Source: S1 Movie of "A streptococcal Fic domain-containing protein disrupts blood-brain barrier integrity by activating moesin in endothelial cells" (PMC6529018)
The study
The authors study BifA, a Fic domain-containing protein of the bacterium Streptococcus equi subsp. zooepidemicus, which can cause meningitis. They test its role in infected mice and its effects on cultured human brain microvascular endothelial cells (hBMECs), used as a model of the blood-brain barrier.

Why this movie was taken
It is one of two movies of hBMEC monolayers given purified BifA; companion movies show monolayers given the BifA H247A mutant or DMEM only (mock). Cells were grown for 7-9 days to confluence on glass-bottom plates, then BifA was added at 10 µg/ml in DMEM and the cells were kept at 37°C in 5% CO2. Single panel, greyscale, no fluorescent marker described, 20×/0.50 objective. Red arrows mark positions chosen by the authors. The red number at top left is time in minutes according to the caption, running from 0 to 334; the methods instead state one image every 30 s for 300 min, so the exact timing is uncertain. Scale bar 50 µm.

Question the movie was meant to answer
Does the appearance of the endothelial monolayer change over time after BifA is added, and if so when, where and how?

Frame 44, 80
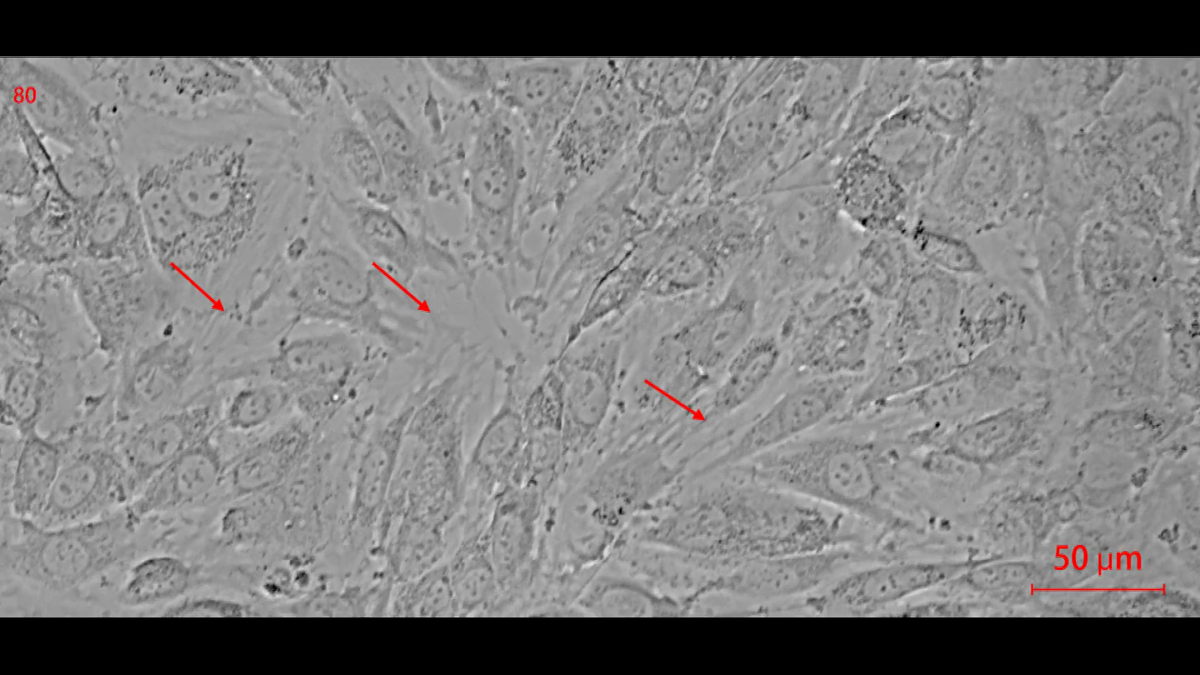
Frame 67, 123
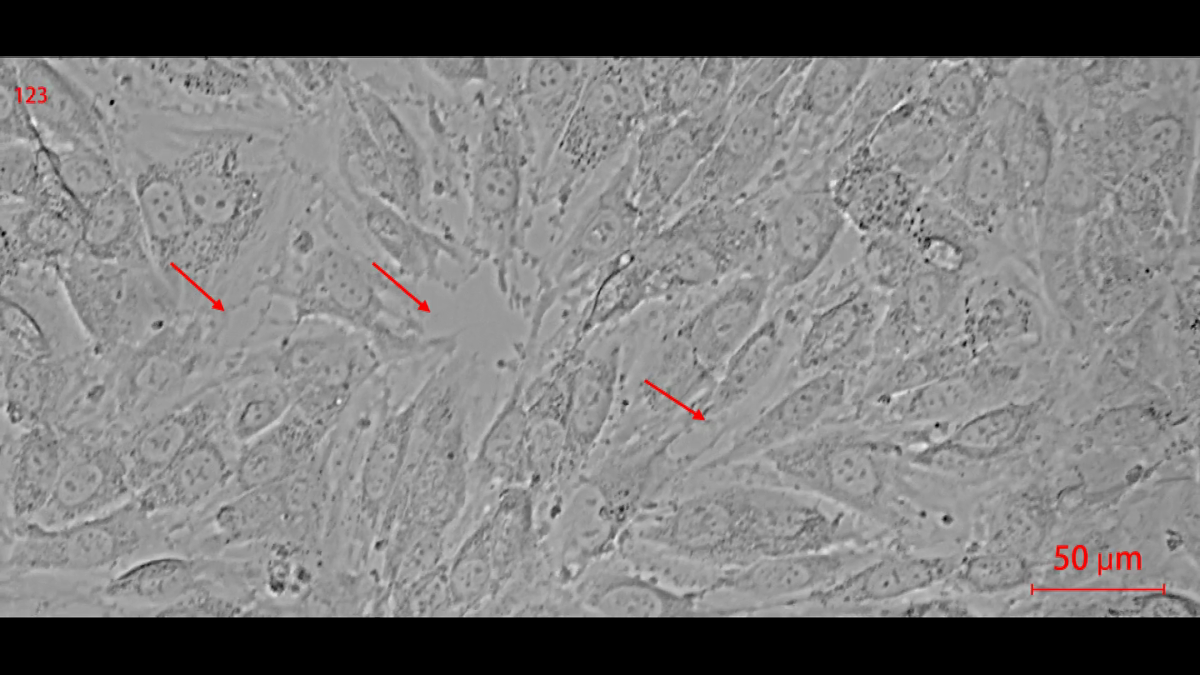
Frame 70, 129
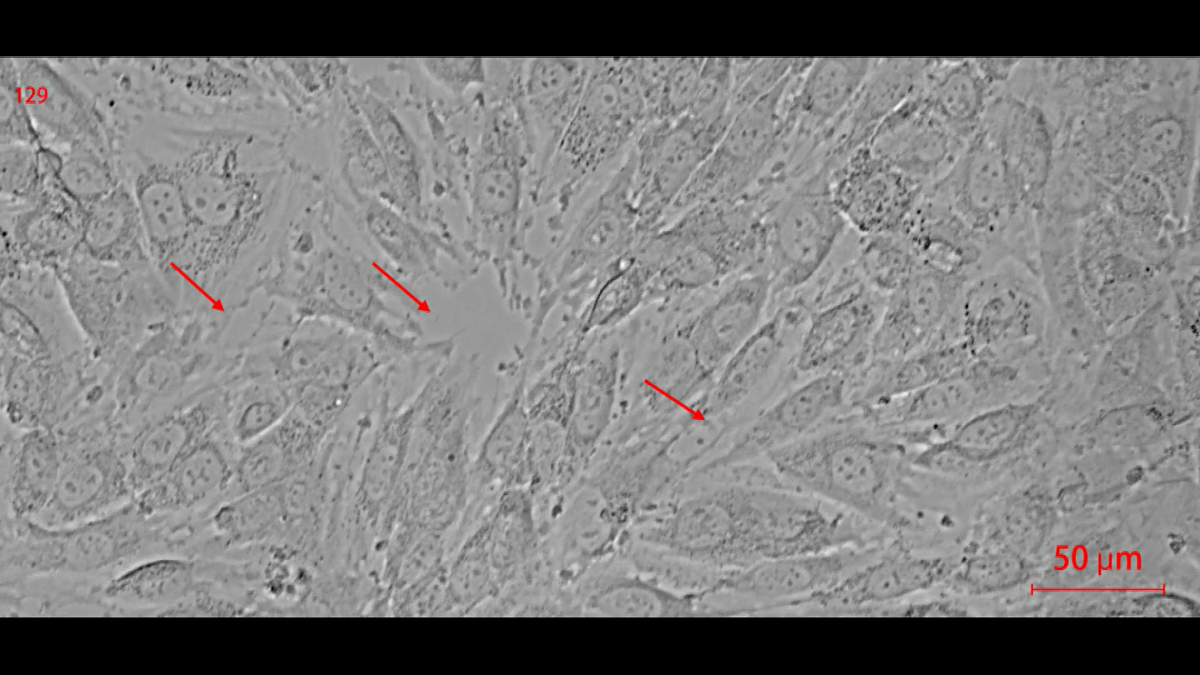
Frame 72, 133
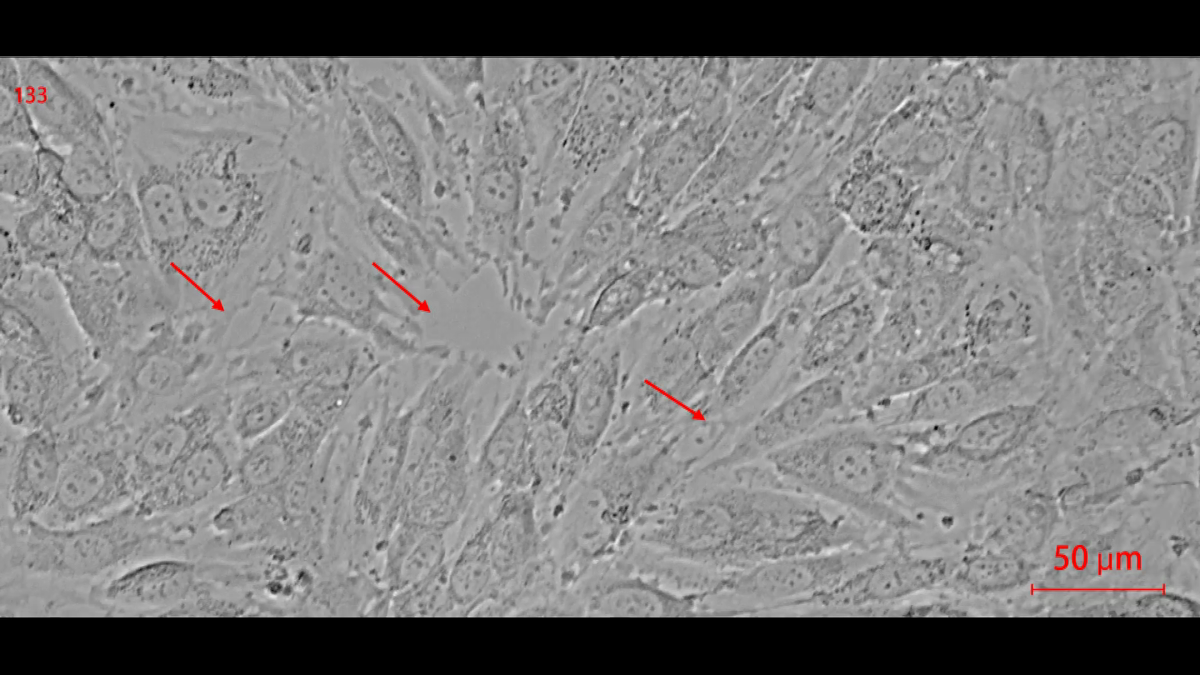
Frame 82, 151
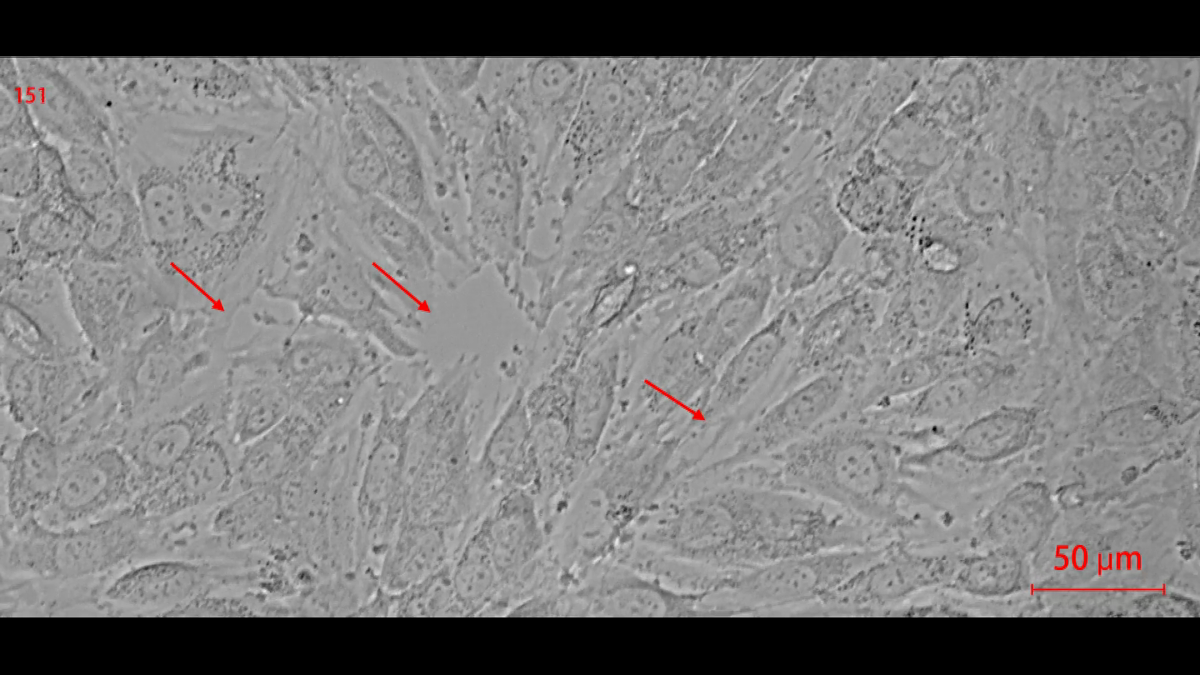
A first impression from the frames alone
The lasting opening forms at the centre of a pre-existing aster of aligned cells. Seen: at clock 0 spindle cells and streaked cytoplasm already converge here. Tips withdraw at about clock 80-105, and a featureless space then persists to 334, while most rounder-cell regions stay covered. Known: in active cell sheets, stress can concentrate where cell orientations converge (topological defects). Inference: the orientation pattern may decide where the barrier fails, with BifA, if it acts, only lowering the threshold. Notes report that the second BifA movie also opened where processes met at a point, which is still only two sites.

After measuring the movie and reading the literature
One big gap opened where cells pointed inward
In one brain-endothelial cell layer given a bacterial protein, the largest lasting gap opened where cells already pointed inward like spokes, but only 1 of 8 gaps in the two treated layers did so clearly and most such spots stayed closed, so cell pattern is not shown to decide where gaps form.

The orientation rule is not established. Of eight lasting gaps away from field edges in the two BifA fields, one sits clearly at a point where cells converge; 17 of 20 convergence points had no lasting gap within 10 um.

The single observation is real. At clock 0 in S1, long cells and streaked lamellae point at the future middle gap. A score for inward-pointing texture is highest in the whole field there, 0.238 against an SD of 0.056, within 8 um of the gap under all six settings. The pattern is a fan of winding +1/2, not a complete aster. A small smooth patch in about the first 40 minutes was re-covered around clock 50-60; the lasting opening came at about clock 70-105 and reached roughly 900 um2. Drift, splicing and duplicated frames do not explain it.

In S2 the top focus, winding +1, lies 9 um outside the edge of the largest gap, and the gap itself is not significantly radial (p 0.16). Two more strong S2 foci stayed covered. The S1 right-arrow gap opened between side-by-side cells.

Thinness competes directly. It predicts the S1 gap nearly as well (AUC 0.94 against 0.965). When random sites are matched for thinness, the S1 orientation effect weakens from p 0.007 to 0.058. Four of eight BifA gaps were in the thinnest 6% or so, but two were not thin.

Three of 20 BifA foci lay within 10 um of a lasting gap, about one expected by chance; none of 21 did in three control fields. Those controls are weak: S3 and S4 are one field, two fields had no interior gap to match, and their foci are mostly weaker. Mock S6 had eight lasting small smooth patches, so only large openings, 1022 and 326 um2 against at most 133, separate BifA from controls.

The ordinary account is that retracting cells part at thin places where several tips meet. Endothelial gaps on glass already favour multicellular vertices (PMC6497229); epithelial holes are linked to defects and Hydra tears at fibre foci. The source paper shows this gap in Fig 3B, but no passage or figure I saw discusses orientation. Seen: where and when one gap opened. Untested: stress, contraction, bare substrate, and any threshold lowered by BifA.

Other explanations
1. Thin region alone. 35-40%. For S1: AUC 0.94 against 0.965 for radial; thinness given matched radial score p 0.102, radial given matched thinness p 0.058. Not separable. Against: S2 largest gap only 81st percentile thin.
2. Many-cell vertex, a known preferred site for endothelial gaps (PMC6497229). 50% that it contributes; overlaps with the best explanation; vertex number not measured.
3. Site incompletely sealed before BifA acted: early smooth patch, later re-covered. 25%. Against: S2 largest gap 0% open in frames 1-15.
4. Coincidence plus selecting the largest gap in two shown fields: 35%. For: 1 of 8 gaps.
5. Ultra-thin intact sheet or single-cell tunnel: 15%. Ragged tips of several cells ring the space, favouring a gap between cells; no membrane label.
6. Focus, drift or compression artefact: under 5% for the large S1 gap; more likely for small patches, since mock S6 has them.

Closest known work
Nearest: PMC6497229 (opened in passages): endothelial gaps, modelled and in HUVECs on glass, open preferentially at multicellular vertices. Same: endothelium on glass, multi-cell meeting points. Differs: spontaneous gaps, no toxin, no orientation field.
PMC13469578 (opened in passages): model of holes near nematic defects, citing MDCK experiments on soft gels; high friction prevents holes. Same: holes at defects. Differs: epithelium/model, not endothelium on stiff glass.
PMC11925399 (opened in passages): Hydra rupture holes form exclusively at actin-fibre foci. Same: opening at a focus. Differs: pressurised whole tissue, supracellular fibres.
PMC12518141 (opened in passages): topological defects in endothelial layers under flow; passages read do not report gap opening.
PMC5490010 and PMC10959525 (not opened; search abstracts): toxin-triggered tunnels through single endothelial cells.
Source PMC6529018 (opened).
Left as new: only that one BifA-induced gap coincided with an orientation focus, and one lay beside another.

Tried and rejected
S3 and S4 as two replicates: one field. S5/S6 and S1/S2 did not match each other.
Low texture as proof of bare glass: mock S6 has 8 small lasting patches; S3 has a 133 um2 patch at the field edge, excluded from counts, partly present from the start.
Full +1 aster at the S1 site: +1/2.
'Foci open': 17 of 20 BifA foci did not. 'Gaps need foci': 7 of 8 gaps were not clearly at one.
S2 as a clean repeat: at the gap itself the winding is unstable with 4 of 12 radial sectors; AUC 0.57-0.87 and p 0.09-0.36 across settings.
S1 right-arrow gap: 93rd radial percentile at my hand-picked point but 36th over the detected part; the former is reported as a possible measurement in favour.
Mock S6 focus picked by eye: score only 0.076, so weak negative evidence.
Opening only from clock 80: earlier transient patch.

